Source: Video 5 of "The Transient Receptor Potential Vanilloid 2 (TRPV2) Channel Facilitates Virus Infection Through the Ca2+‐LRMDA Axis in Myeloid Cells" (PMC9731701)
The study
The authors delete the calcium-permeable channel TRPV2 in mouse myeloid cells, put back normal or mutant channels, and test how viruses attach to and enter the cells.

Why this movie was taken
It belongs to a set of live recordings of SV40 virus on mouse bone marrow-derived dendritic cells. The cell lacks TRPV2 (Lyz2-Cre; Trpv2fl/fl) and has been given a related channel, TRPV1; from the order of the text this is probably normal TRPV1, but it could be the mutant TRPV1 D646N/E648/651Q, which lacks calcium permeability. Green is CellMask Green, a plasma membrane stain. Red is the near-infrared quantum dot packed inside SV40 particles; the red arrow marks a particle. The paper does not identify the other red signal. One cell, single panel, structured illumination microscopy (HiS-SIM) at 37 °C. Printed clock 0 to 15 min, 16 frames, so about 1 min apart. Scale bar probably 5 µm (from the related figure; not stated for the movie).

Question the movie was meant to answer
Where is the marked virus particle relative to the cell membrane over time, and does its position change?

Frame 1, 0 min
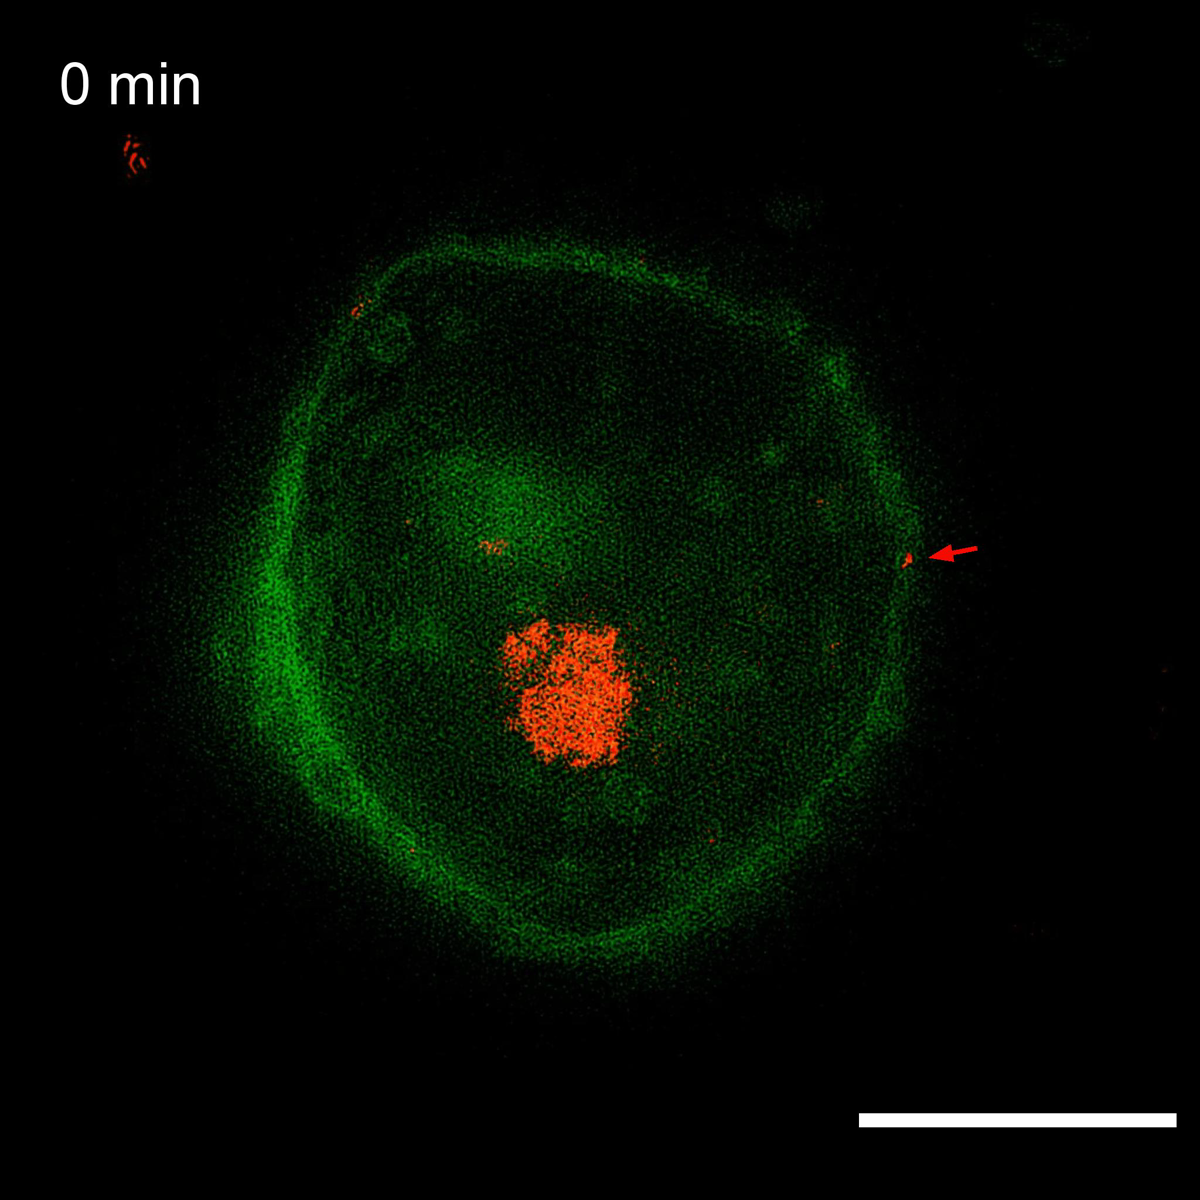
This is a bone marrow-derived dendritic cell, a phagocytic sentinel that constantly samples its surroundings. CellMask outlines its plasma membrane as a closed, fairly smooth contour, about 10 µm across if the bar is 5 µm. Fainter stain inside, including rounded bodies just beneath the membrane, probably marks internalised membrane or folds above and below the focal plane.

In other cells, SV40 binds GM1 ganglioside through its VP1 capsid protein; the membrane curves around the roughly 45 nm particle, and vesicles carry it inward towards the endoplasmic reticulum. This cell has no TRPV2 and carries TRPV1 instead, probably the calcium-permeable form, so the recording probes whether a virus at its surface stays there or enters.

At 0 min the marked particle, reported by its packaged quantum dot, lies at the cell edge, overlapping the membrane stain. This fits an attached virus, but the membrane band is far wider than a virion, so one image cannot separate bound from just internalised. A similar signal touches the membrane on the opposite side.

The large mass deep in the cell is far too big for one virion. It could be virus accumulated in endosomes, a reporter delivered with the channel, or autofluorescence; it is not by itself evidence of entry.

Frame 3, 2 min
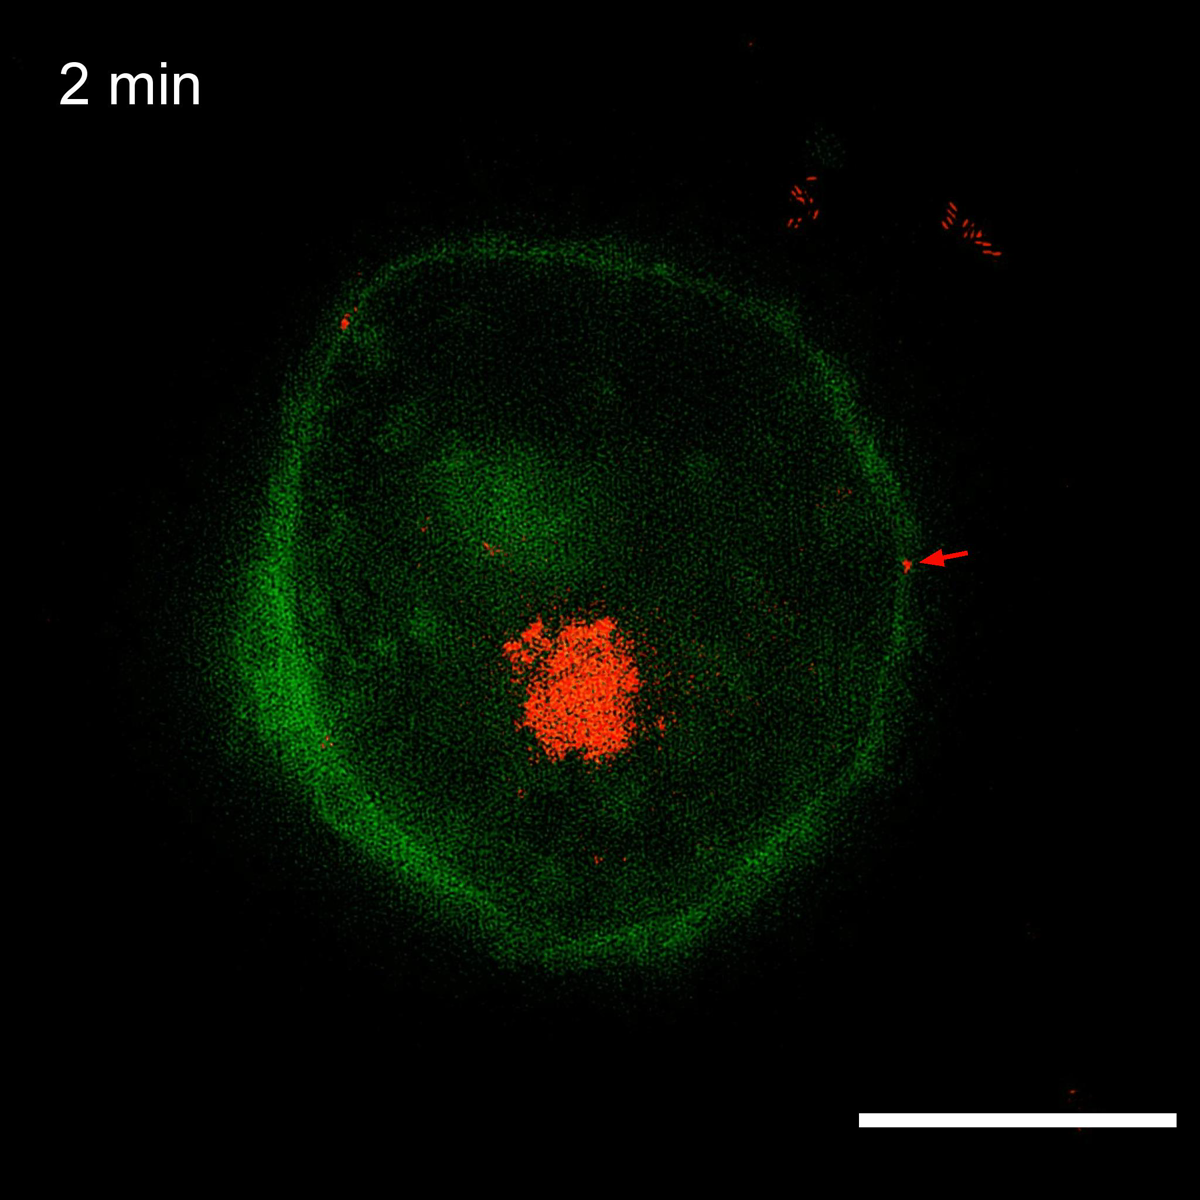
The marked SV40 particle is held at the dendritic cell's edge, with no resolvable inward movement over these two minutes. Its quantum-dot signal overlaps the CellMask band in all three frames, and the particle on the opposite side also stays at the membrane.

Signals outside the cell behave differently: they turn up in new places each minute, sometimes broken into stripes, as expected if they move while the SIM image is being built up. A free SV40-like particle diffuses at about 8 µm²/s in solution (PMC3828148), enough to cross a cell's width within seconds, so staying put for two minutes argues for tethering. In other cells, SV40 diffuses briefly on the membrane and is then immobilised, and the confinement of related polyomavirus-like particles depends on actin (PMC2777510). Confinement here could mean several bound receptors or a shallow pit, but a vesicle just beneath the membrane would look the same.

The deep mass keeps its place and broad outline. One small spot beside it can be followed through all three frames and moves only about 0.1 µm; the other small spots change between frames and cannot be followed as virus transport.

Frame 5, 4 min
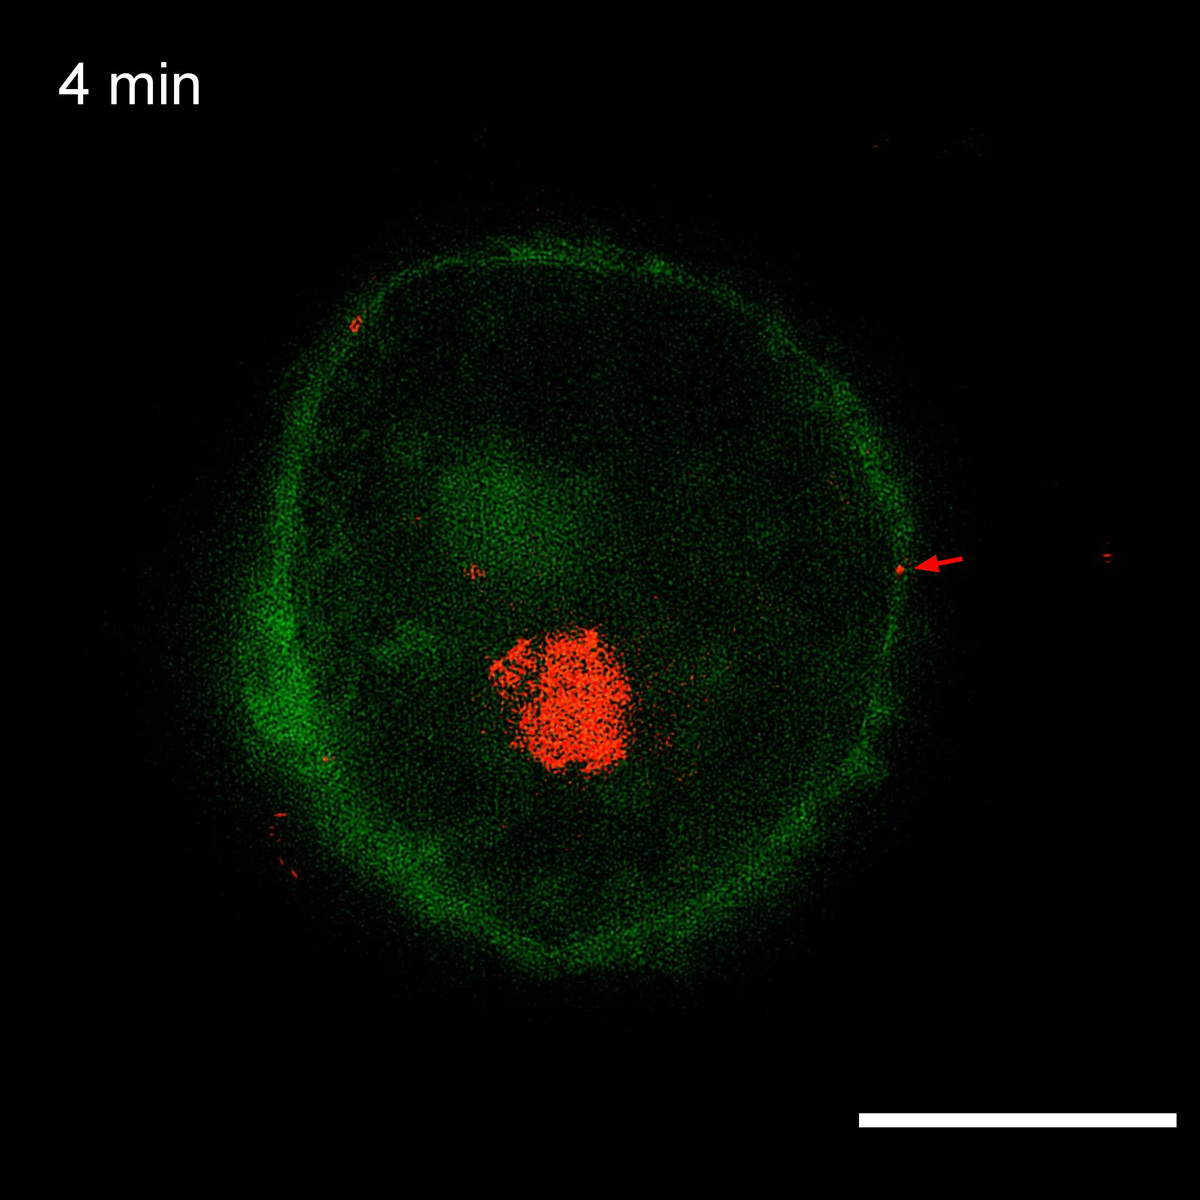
The marked SV40 particle stays held at the dendritic cell's edge through 4 min, still overlapping the CellMask band. Its shift of roughly 0.15 µm is similar to the small movements elsewhere in the cell, so it is not evidence of entry.

The particle on the opposite side keeps its contact with the membrane while it shifts by about 0.2 µm. Particles that stay with the membrane as it moves are probably attached to it, or sit in pits or vesicles very close beneath it. Slow remodelling of the actin cortex could produce small contour changes, though slight focal drift could contribute.

Two faint spots about 0.35 µm apart stand out from the background at 3 min, a little inside the membrane near the marked particle, and are dimmer again at 4 min. They could be viruses or other cargo lying out of focus, and nothing links them to the marked particle.

The deep mass shifts by about 0.3 µm and keeps its side lobe in place, as a compartment carried by slowly moving cytoplasm would. The traceable spot beside it moves about 0.45 µm in the same direction, with most of that probably shared drift and no sign of directed transport. Signals outside the cell still change place each minute.

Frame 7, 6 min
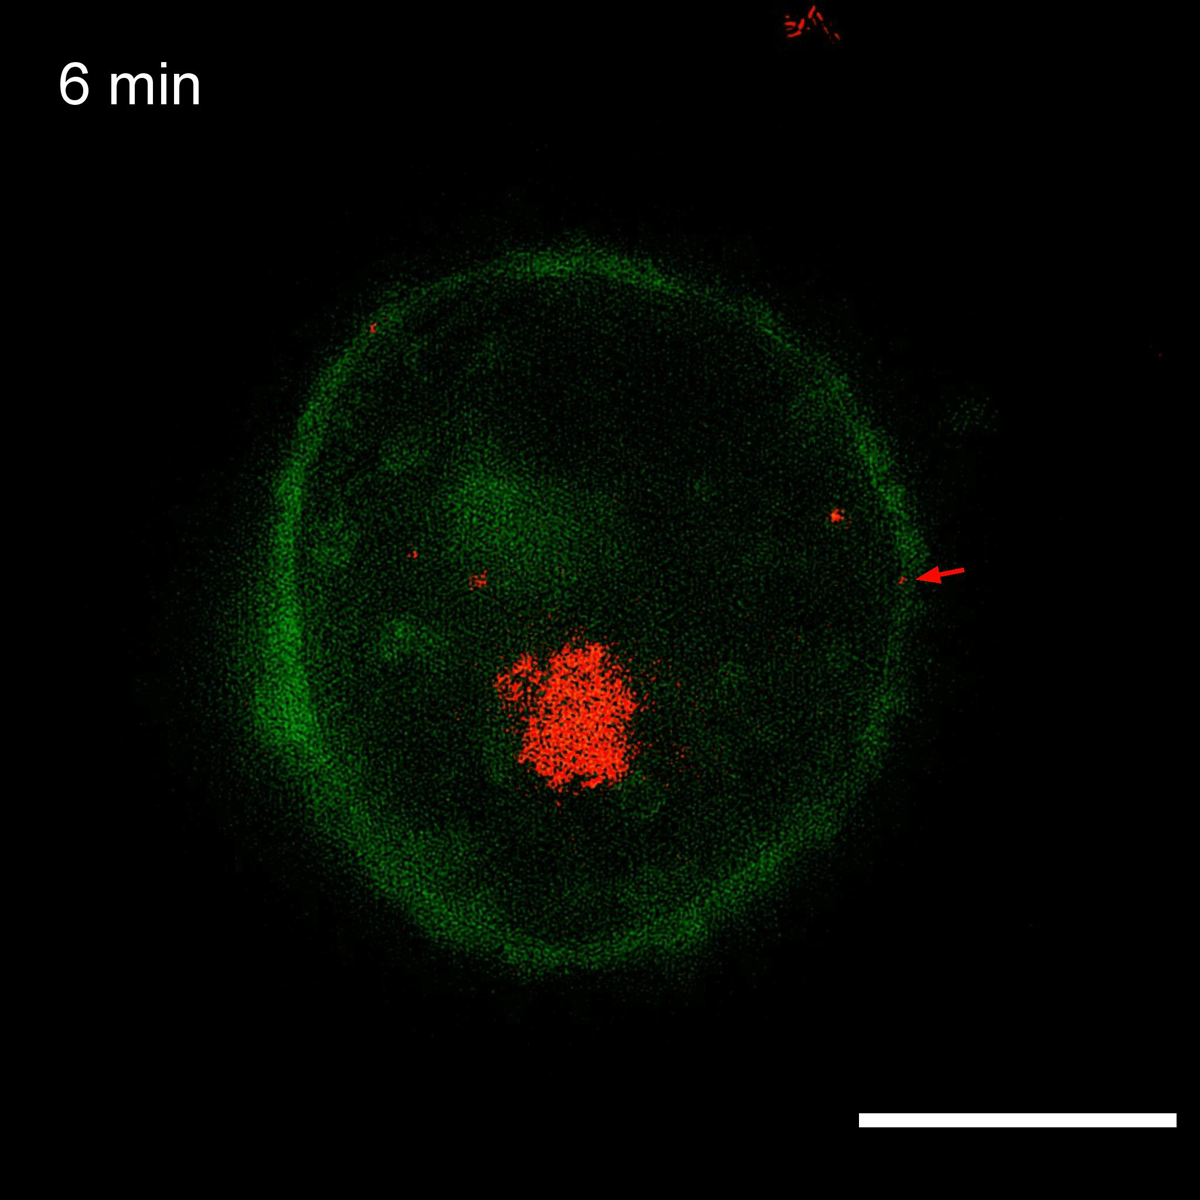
The marked SV40 particle remains in contact with the dendritic cell's edge at 6 min, still without resolvable entry. Its shift of about 0.2 µm is matched by the deep mass, so most of it is probably whole-cell or stage drift. Its quantum-dot signal is weaker at 5 and 6 min than at 4 min. Slight defocus or quantum-dot blinking could explain that, so dimming alone does not mean uptake or loss.

The cell's outline rounds up, mainly between 5 and 6 min, as the kinks along its lower flank smooth out. Cortical actin and myosin probably reshape the membrane, but a change of focal plane could contribute, since a membrane-associated spot fades out and other internal spots brighten at the same time. The particle on the opposite side stays with the inward-shifting membrane, supporting close association.

A spot about 1 µm inside the membrane becomes bright near the marked virus. Much fainter signal is already detectable roughly half a micrometre away at 4 and 5 min, so an object already inside the cell may have come into focus or blinked on. The marked particle is still present at the edge, so this is a separate signal, not its entry; its origin is unresolved.

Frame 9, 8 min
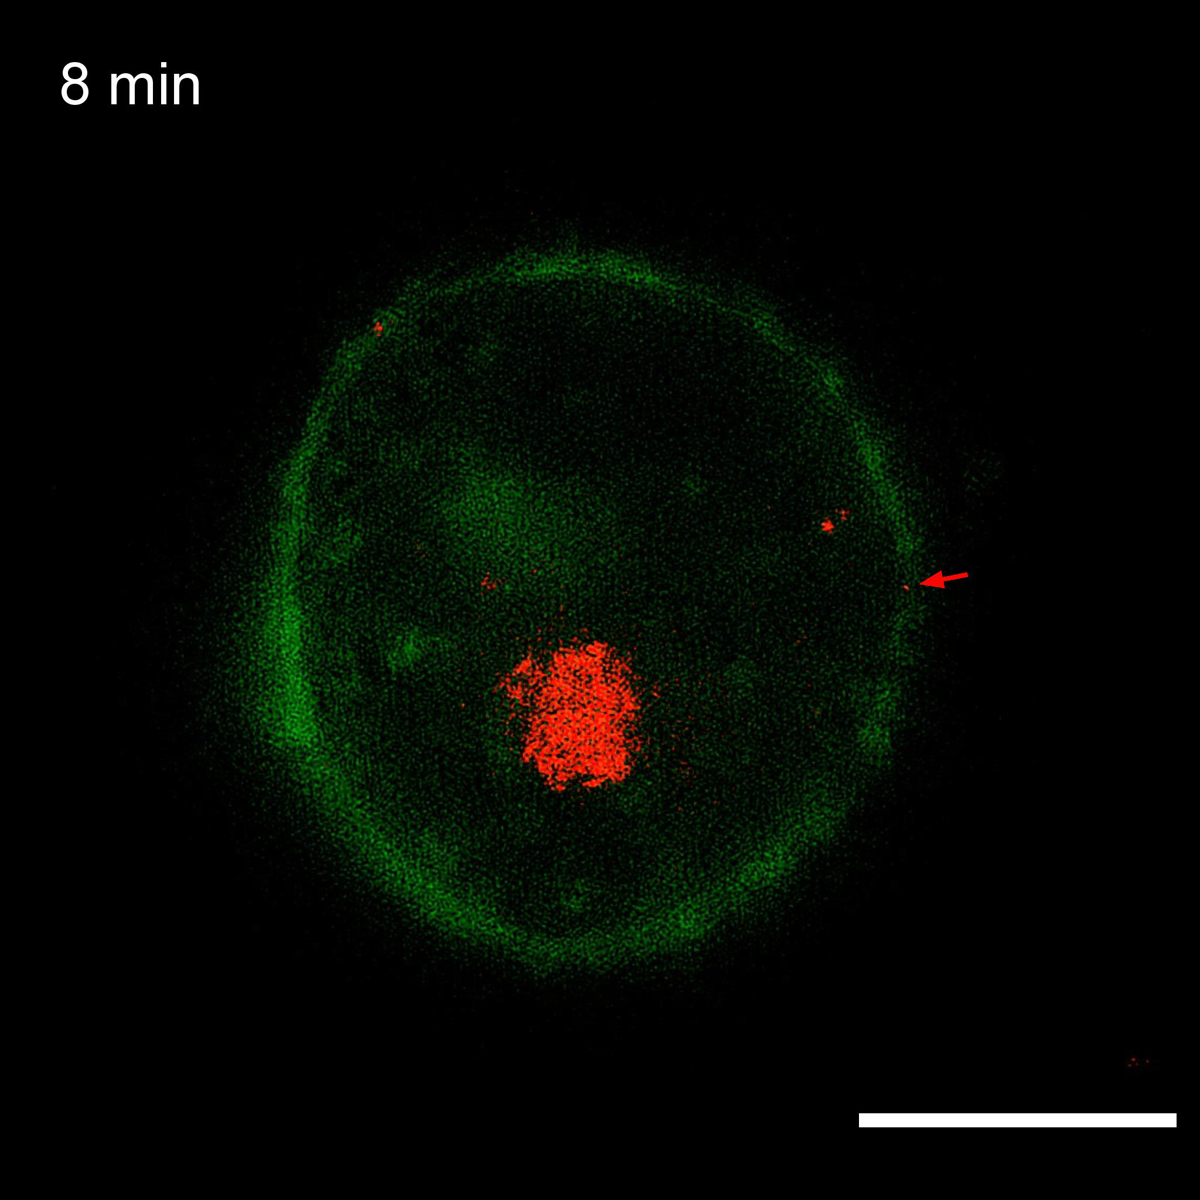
The marked SV40 particle is still held at the dendritic cell's edge at 8 min. It moves only about 0.1 µm, roughly along the membrane rather than inward, and still overlaps the CellMask band. Its quantum dot remains weak but detectable, while the particle on the opposite side brightens and also stays on the membrane. Prolonged contact at both sites favours tethering, although a shallow pit or a vesicle just beneath the surface remains possible.

The separate signal inside the cell changes more. Between 6 and 7 min it shifts about 0.2 µm inward and a fainter companion appears about 0.3 µm away; both then nearly hold their positions. This could be a cargo-bearing compartment changing shape or splitting, or two neighbouring objects, one coming into focus or blinking on. One short step that then stops is not evidence of sustained motor transport, and its viral identity is unconfirmed.

The deep mass barely moves. Two faint spots beside it dim, probably through defocus or blinking.

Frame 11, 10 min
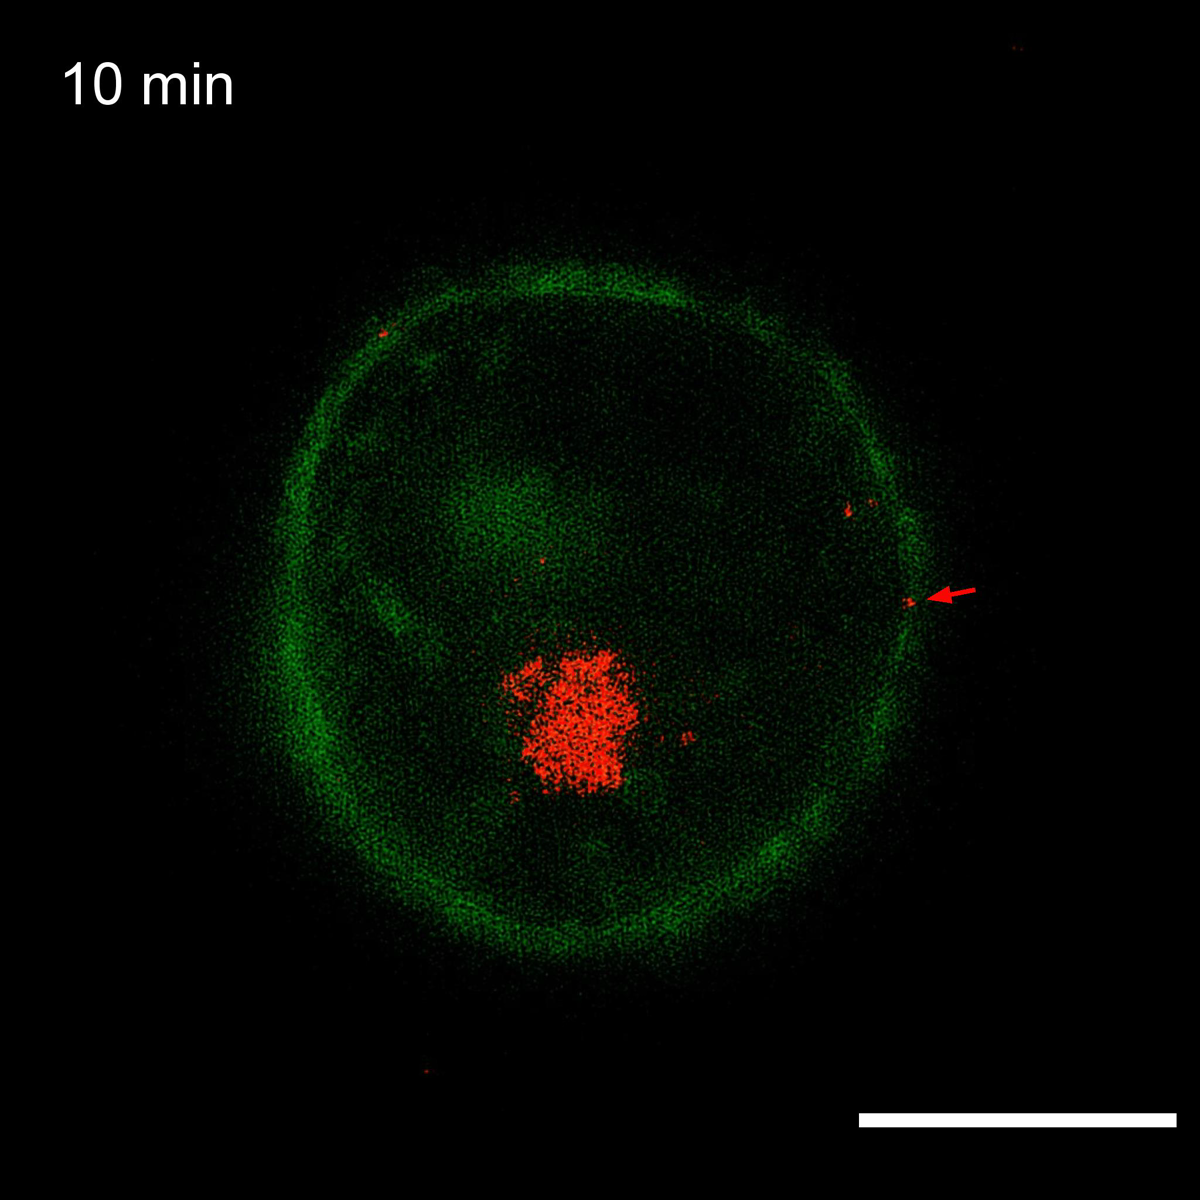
The dendritic cell contracts while the marked SV40 particle stays held at its edge. The cell's profile shortens by about 0.5 µm, or 5%, between 8 and 10 min as two opposite edges each draw in by about a quarter of a micrometre, one of them flattening. Cortical actomyosin could do this, though a change of focal plane through a rounded cell would look similar.

The marked particle slides about 0.25 µm along the membrane rather than inward, while the deep mass moves only about 0.1 µm, so part of the slide is probably its own. Its quantum dot is brighter again at 9 and 10 min, so the earlier dimming was reversible, as blinking or defocus would be. The particle on the opposite side also keeps to its membrane.

The separate pair inside shifts about 0.3 µm back outward between 8 and 9 min, then nearly stops. Moving together suggests that both spots share a compartment or are linked. The reversal weakens any case for steady inward transport.

A CellMask-stained body inside the cell changes from compact to elongated, roughly 1 µm long. This may be an endosome stretching or a membrane fold turning into focus; no resolved virus signal accompanies it.

